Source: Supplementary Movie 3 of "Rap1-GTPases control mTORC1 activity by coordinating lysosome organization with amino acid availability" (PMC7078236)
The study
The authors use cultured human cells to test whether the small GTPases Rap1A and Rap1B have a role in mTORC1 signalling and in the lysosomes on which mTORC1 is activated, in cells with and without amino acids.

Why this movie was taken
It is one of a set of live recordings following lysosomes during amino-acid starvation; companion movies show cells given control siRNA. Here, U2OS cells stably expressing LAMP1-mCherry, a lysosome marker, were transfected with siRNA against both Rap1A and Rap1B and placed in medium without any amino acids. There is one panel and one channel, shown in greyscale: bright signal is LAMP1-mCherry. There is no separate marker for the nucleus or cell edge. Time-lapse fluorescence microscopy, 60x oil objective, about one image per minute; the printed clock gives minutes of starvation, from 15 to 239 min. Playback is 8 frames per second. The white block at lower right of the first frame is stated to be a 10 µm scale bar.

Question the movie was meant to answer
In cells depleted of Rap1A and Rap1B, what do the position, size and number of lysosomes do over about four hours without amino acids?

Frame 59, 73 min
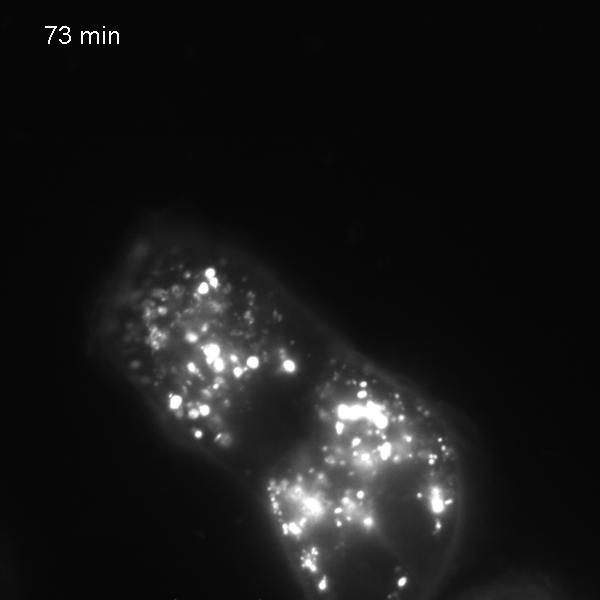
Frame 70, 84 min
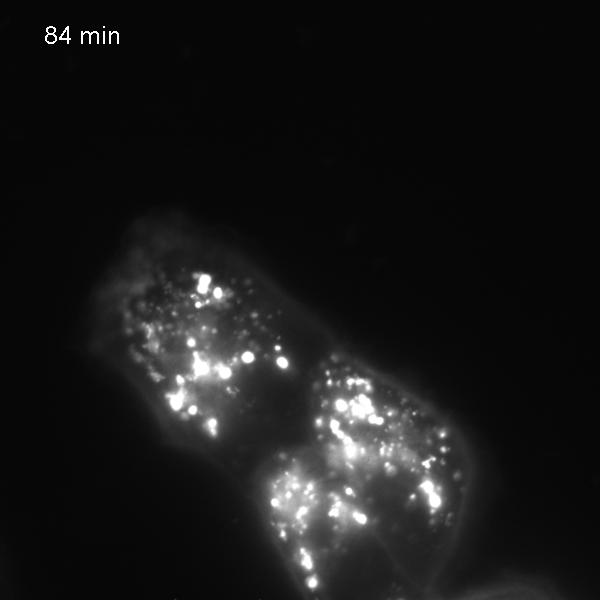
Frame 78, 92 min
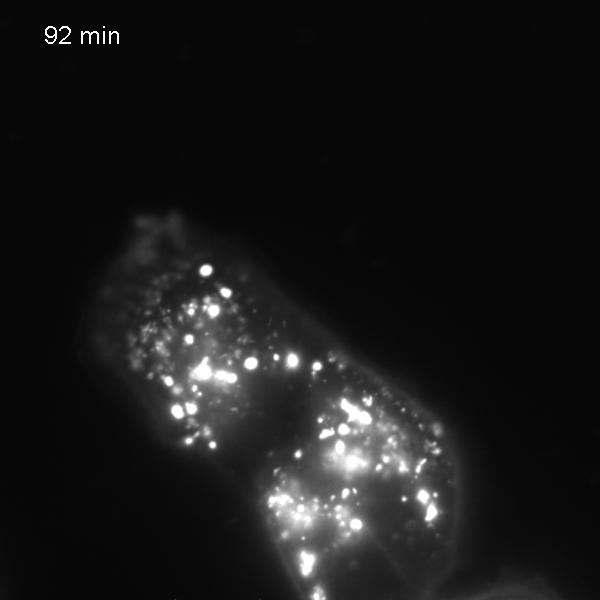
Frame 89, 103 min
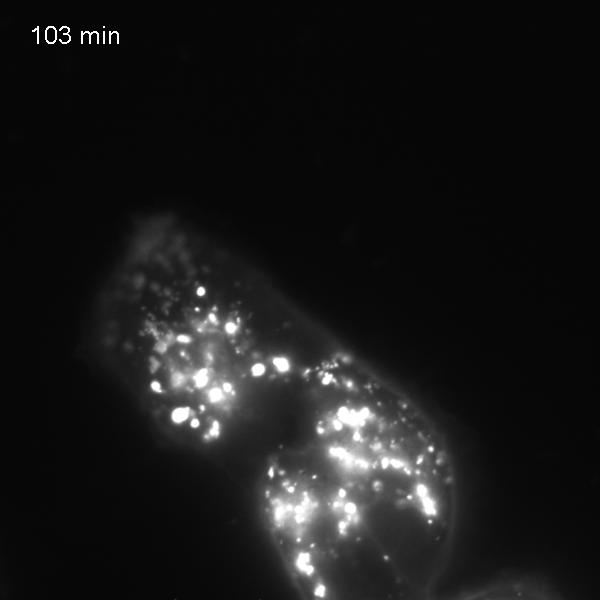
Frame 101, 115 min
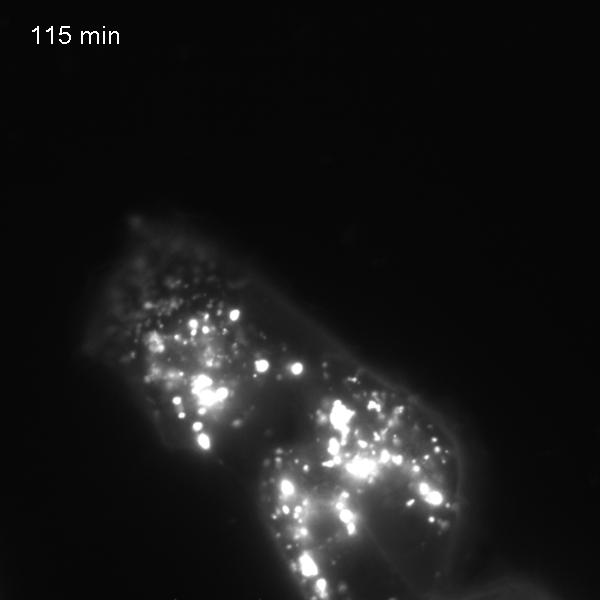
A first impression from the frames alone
One starved cell sorts its lysosomes: dim small ones fill the free end, bright large ones gather toward the neighbours. Seen: at 15-47 min bright and dim lysosomes mix through the upper cell, with bright bodies near its far end. From about 90 min a textured field of dim small lysosomes reaches the far tip, while most bright bodies lie in the centre, at the lower end or beside the probable nucleus; this is clear at 130-206 min. The overall spread hardly changes, so a mean-distance measure would miss it. Known: lysosome subpopulations differ in motility, acidity and motor adaptors. Inference: Rap1-depleted starved cells may respond to starvation in only one lysosome class, with large lysosomes drawn inward and small ones left at or sent to the edge. Flattening of the far end could also reveal dim lysosomes, and exogenous LAMP1 brightness is only a proxy for size.

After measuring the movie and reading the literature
Bright lysosomes retreat; a refocus unmasks dim ones
In one of three Rap1-depleted, starved cells in this movie, the few brightest lysosomes leave the cell's free end over roughly forty minutes, but the field of dim lysosomes that seems to fill that end appears abruptly across a break in recording, as if the picture had come back into focus.

The tests that would settle this cannot be run: there are no z-stacks, no nuclear marker, and one movie of Rap1 depletion of this length. In that movie the bright retreat is found in one of three depleted cells; in the other two the bright share near the edge rose.

In that upper cell the bright half of the finding is real. About 23% of bright lysosomal area lay in the far third at first, 4% by frames 81-100, then 1-2% for most of the rest, at every threshold tried. A bright band slides inward over frames 55-95, and sharp bodies can be watched going down. Total bright area rose meanwhile, so they moved rather than faded. Only two or three large bodies are involved, and one or two came back at frames 141-180. Chance movement is therefore possible.

The dim half is probably mostly a focus effect. Resolvable dim spots at the far end number 17 in frame 109 and 42 in frame 110, exactly where the clock skips from 123 to 126 min. Summed signal there does not jump, and blurring later frames restores the earlier count. Sharpness steps up at that point. After it, dim spots near the edge do not increase before the next break (59.5 to 48.1). Against this, early frames were equally sharp with fewer dim spots, tip signal rose slowly until about frame 165, and a second sharpness step, also at a clock break, barely changed the count. I infer a refocus; no document mentions one.

Controls do not make the pattern special to Rap1. Brighter-inside is there at the start in this cell and both control movies (rho 0.43, 0.43, 0.66). Two of four control cells lost bright edge material too; the other two began with it inside. Dim edge spots fell strongly late in only one of the two Movie 1 control cells, which also lost sharpness. Retention of dim lysosomes as a Rap1 effect is untested.

The paper shows this same cell in Supplementary Fig. 7a, bright bodies gone from the zoom at 239 min, without remark. Its text says depleted cells seemed unable to reorganise their lysosomes and that perinuclear lysosomes are larger in starved cells; Supplementary Fig. 8 shows cargo differences by EM. A similar size gradient is known elsewhere. What is left is modest: in one published cell, 'unable to reorganize' overlooks an inward shift of its brightest lysosomes. Neither cause nor mechanism is shown.

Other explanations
A. Class-specific sorting, dim ones held or sent outward and bright ones drawn in. For: dim edge spots persist late in the upper cell (48-60) while falling in one control cell (19.8 to 3.4 over frames 100-207). Against: 0 of 2 other depleted cells show the bright retreat; dim spots did not fall in all controls (Movie 2 lower cell 26.5 to 27, upper 33 to 25; Movie 1 left 11.6 to 10.9 after frame 100); the control cell that lost dim spots also lost sharpness (9.7 to 6.8). About 12%.
B. Standing brighter-inside gradient plus chance movement of a few bodies. For: rho of peak vs edge distance is 0.43 at the start here and 0.43 and 0.66 in controls; haze over thick regions inflates it. About 15%.
C. Breakup of bright lysosomes into small ones. For: short curved dim profiles at frames 137-150. Against: bright area conserved during the loss, dim count rises in one step. About 3%.
D. Focus alone for both halves: bright bodies stay sharp as they move, and the bright share stays low after the refocus. But tip sharpness fell from frame 66 during the move. Not separately favoured.

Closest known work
Nearest: PMC7078236 (source, opened): same cell; in starved cells perinuclear lysosomes appear larger than peripheral. Left as new: only that, in 1 of 3 depleted cells of its movie, bright lysosomes do move in, and that part of the apparent change is probably focus.
PMC4893818 (opened): FLCN-positive perinuclear lysosomes slightly larger with short movements, peripheral ones fast; starvation clustering needs FLCN; no Rap1.
PMC8938454 (opened): RUFY3 loss gives smaller, peripheral lysosomes and blocks starvation clustering; same link of size and position, other protein.
PMC12849086 (opened, passages): Rap1 depletion raises lysosome motility and abundance in fed cells; no size-class sorting found there.
PMC3908945 (opened): larger lysosomes diffuse less, active transport unchanged, so size alone need not sort them.
PMC6972631 (opened, passages): review of lysosome size and reformation.
PMC10990177 (opened): lysosome heterogeneity by position and size.
PMC12864862 (abstract only): perinuclear lysosomes more acidic, less mobile.

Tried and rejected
Rejected: bleaching (image mean rises 24 to 28) and the background lift near frame 141; saturation or threshold choice; simple defocus of bright bodies. Raw peak ranking is haze-biased, so contrast and scale-selected spots were added. Positive control for the counter: added blur lowers counts. The lower-right cell's brightness-edge correlation fell, 0.36 to 0.05. Per-cell test in 7 cells and within-break test weakened generality. The edge-half sharpness score also falls when bright spots leave, so it is an imperfect focus test in controls. Movies 6 and 15 unsuitable.

